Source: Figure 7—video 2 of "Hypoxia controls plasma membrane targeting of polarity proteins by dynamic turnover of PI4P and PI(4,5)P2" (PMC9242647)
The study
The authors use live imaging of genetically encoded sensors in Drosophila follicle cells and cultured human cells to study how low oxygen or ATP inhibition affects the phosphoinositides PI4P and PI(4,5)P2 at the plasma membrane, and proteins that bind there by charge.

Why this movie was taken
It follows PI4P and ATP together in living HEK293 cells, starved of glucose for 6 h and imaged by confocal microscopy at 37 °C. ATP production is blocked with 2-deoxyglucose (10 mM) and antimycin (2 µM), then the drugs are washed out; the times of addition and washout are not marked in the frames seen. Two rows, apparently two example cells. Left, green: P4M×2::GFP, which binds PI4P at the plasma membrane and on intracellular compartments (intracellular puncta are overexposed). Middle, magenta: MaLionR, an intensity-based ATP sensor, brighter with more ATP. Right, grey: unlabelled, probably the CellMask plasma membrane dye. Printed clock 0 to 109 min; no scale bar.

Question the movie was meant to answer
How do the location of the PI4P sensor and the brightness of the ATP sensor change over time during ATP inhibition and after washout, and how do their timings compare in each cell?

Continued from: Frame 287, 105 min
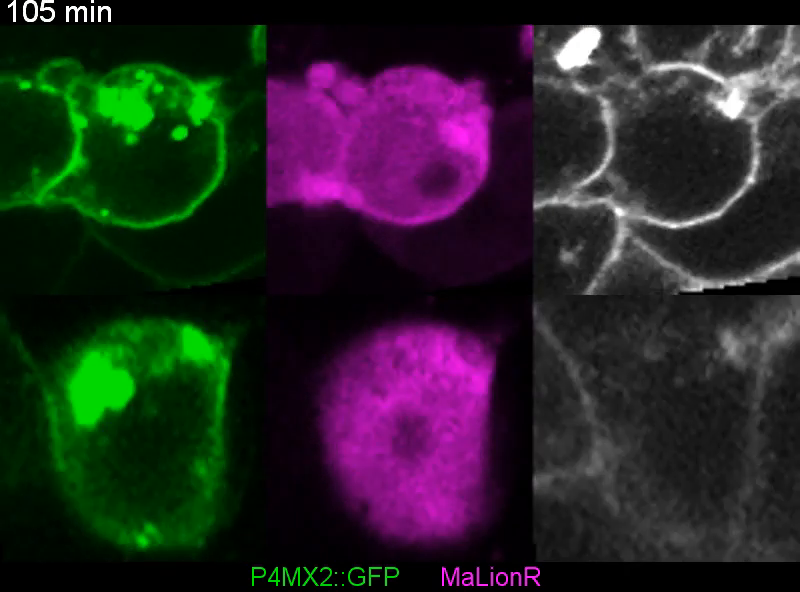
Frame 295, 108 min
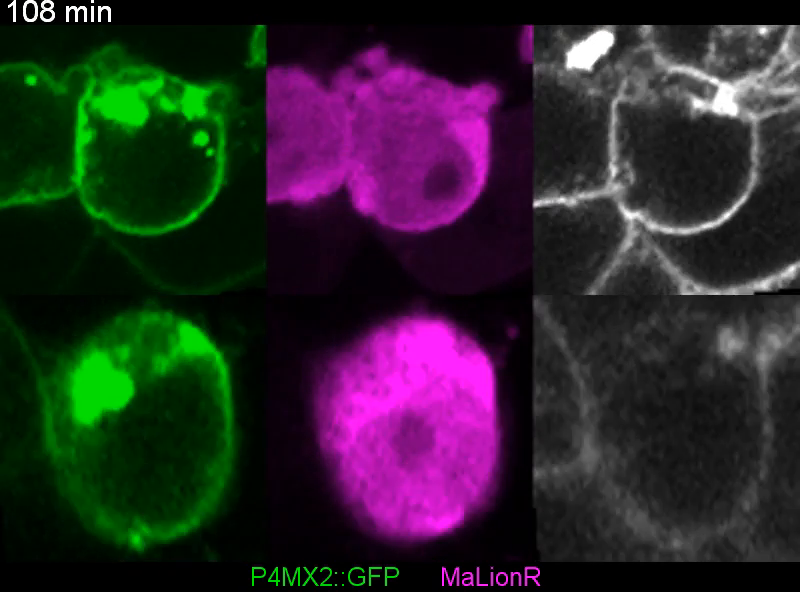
The lower cell is now completing its recovery, with ATP and surface PI4P rising together. Its MaLionR climbs every minute and most steeply from 107 to 108 min, saturating in the upper cytoplasm. The nucleus emerges as a paler round area with a nucleolus-like spot, a difference that may reflect sensor distribution rather than local ATP. P4M×2::GFP sharpens from a patchy right-hand line to a smooth, nearly continuous one by 108 min as the cytosol clears, so PI4P recovery, which began before the visible ATP rise, was not finished when that rise started. Dye on that border also sharpens somewhat, so focus may contribute.

The cell rounds as well: its straight right border bows outward and the upper right corner is drawn in. The upper cell showed similar rounding after its own ATP rise, consistent with renewed contractility.

The upper cell stays ATP- and PI4P-replete. Its contact with the left neighbour straightens again by 106 to 107 min, and blebs along its upper edge keep disappearing and re-forming.

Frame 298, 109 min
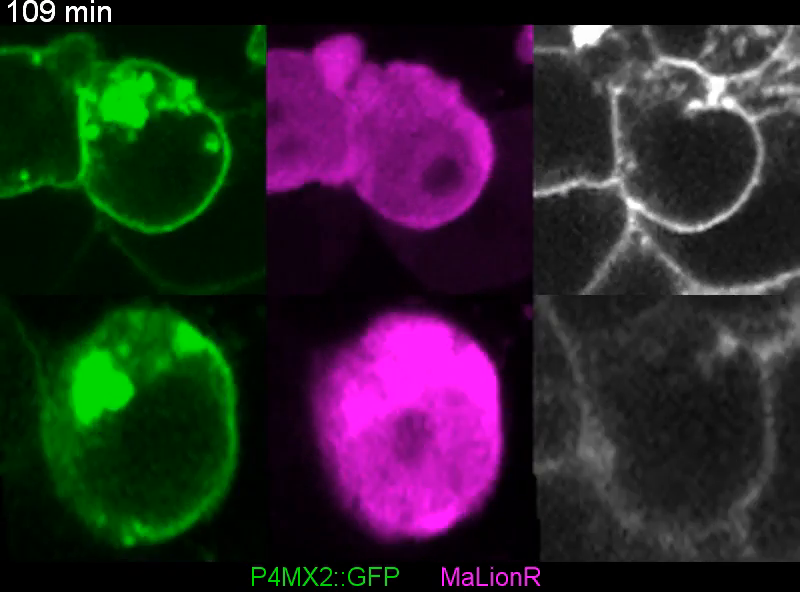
The lower cell is still gaining ATP, and its surface PI4P is at or slightly above its starting level. Its MaLionR is now brighter than at 0 min and saturates across more of the cytoplasm around the nucleus, so further increases there can no longer be read. P4M×2::GFP keeps its smooth line along the right border with a fairly clear cytosol; the line is at most a little stronger than a minute ago, and the left flank remains hazy.

The upper cell keeps its PI4P and most of its ATP signal as it rounds further; MaLionR has eased by about a fifth since 68 min, probably through bleaching or a section dominated by nucleus. Within this minute it draws in the pointed upper right shoulder, while a large rounded bleb, filled with MaLionR and faintly outlined by P4M×2::GFP, swells above its contact with the left neighbour; either cell could be its source. Cortical contraction probably drives both changes.

Across the movie, surface PI4P fell minutes after ATP, then began returning before most of the visible ATP recovery in each cell. PI4P synthesis therefore probably resumes at ATP levels MaLionR barely resolves, with each cell recovering on its own schedule.

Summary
PI4P at the HEK293 plasma membrane is a turnover pool: PI 4-kinase spends ATP to make it, while phosphatases, conversion and lipid transfer drain it. At 0 min, P4M×2::GFP lined both cells and MaLionR was bright. MaLionR began dimming at 3 to 4 min, fell steeply from 5 to 7 min and bottomed by about 9 min, probably once the inhibitors blocked ATP supply. Surface PI4P declined more slowly, to roughly half its border brightness near 20 min, with cytosolic sensor clear in the lower cell by 14 min. Both cells then partly regained their line, peaking near 35 min, while MaLionR crept up. MaLionR stepped down by nearly a third in both cells at 47 to 49 min, probably a change of medium, and the regained line slipped.

The upper cell rebuilt its PI4P line from about 55 to 66 min, while MaLionR rose from 57 to 68 min. The lower cell's line returned gradually from about 67 to 75 min and matched its start by 86 to 89 min, but its MaLionR rose strongly only from 102 min, ending above its start. Both cells rounded, and each formed bleb-like protrusions. The largest internal compartments stayed overexposed, so their PI4P cannot be judged.

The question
The movie answers this partly. The order is fairly clear: ATP falls first, reaching half its loss at about 6 min, then PI4P sensor leaves the surface, half by about 7 min in the upper cell and 11 min in the lower. In recovery, the sensor returns to the membrane before most of the visible MaLionR rise: half-recovered at about 58 versus 62 to 63 min in the upper cell, and about 76 versus at least 104 min in the lower cell. Surface loss is similar in both cells, but release into the cytosol is convincing only in the lower one. MaLionR probably responds poorly at low ATP, and was partly saturated at the start, so PI4P need not truly precede ATP recovery. Unmarked drug times, saturation, focus changes and only two cells prevent exact lags or a general rule.

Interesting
First, the cells fail together but recover apart, with PI4P about 20 min and ATP about 40 min later in the lower cell. A companion recording with a PI(4,5)P2 sensor shows a similar spread: one cell's MaLionR rebounds at 62 to 69 min while the other's stays low much longer. Mitochondrial damage or drug retention may differ between cells. The offset is clear, its cause unknown. Many cells in one dish could be tracked with a mitochondrial potential dye and a ratiometric ATP sensor.

Second, both cells regain about a third of their lost surface PI4P by about 35 min, still under inhibition, and then lose it again. MaLionR creeps up meanwhile, so a little ATP may return, or residual PI 4-kinase may outpace slowed removal. Confidence is moderate, because dye falls while sensor rises but focus and a neighbour contribute. A PI4KA inhibitor during this window, with three-dimensional imaging, would test it.

Third, blebs mark recovery: one on the upper cell at about 61 to 66 min, one on the lower at 70 to 79 min, and repeated ones on the upper edge from about 95 min. Both cells round after ATP returns. Actomyosin contraction may restart before membrane–cortex attachment is restored. The shape changes are clear, the mechanism a guess. Myosin, ezrin and PI(4,5)P2 reporters with ROCK inhibition would test it.

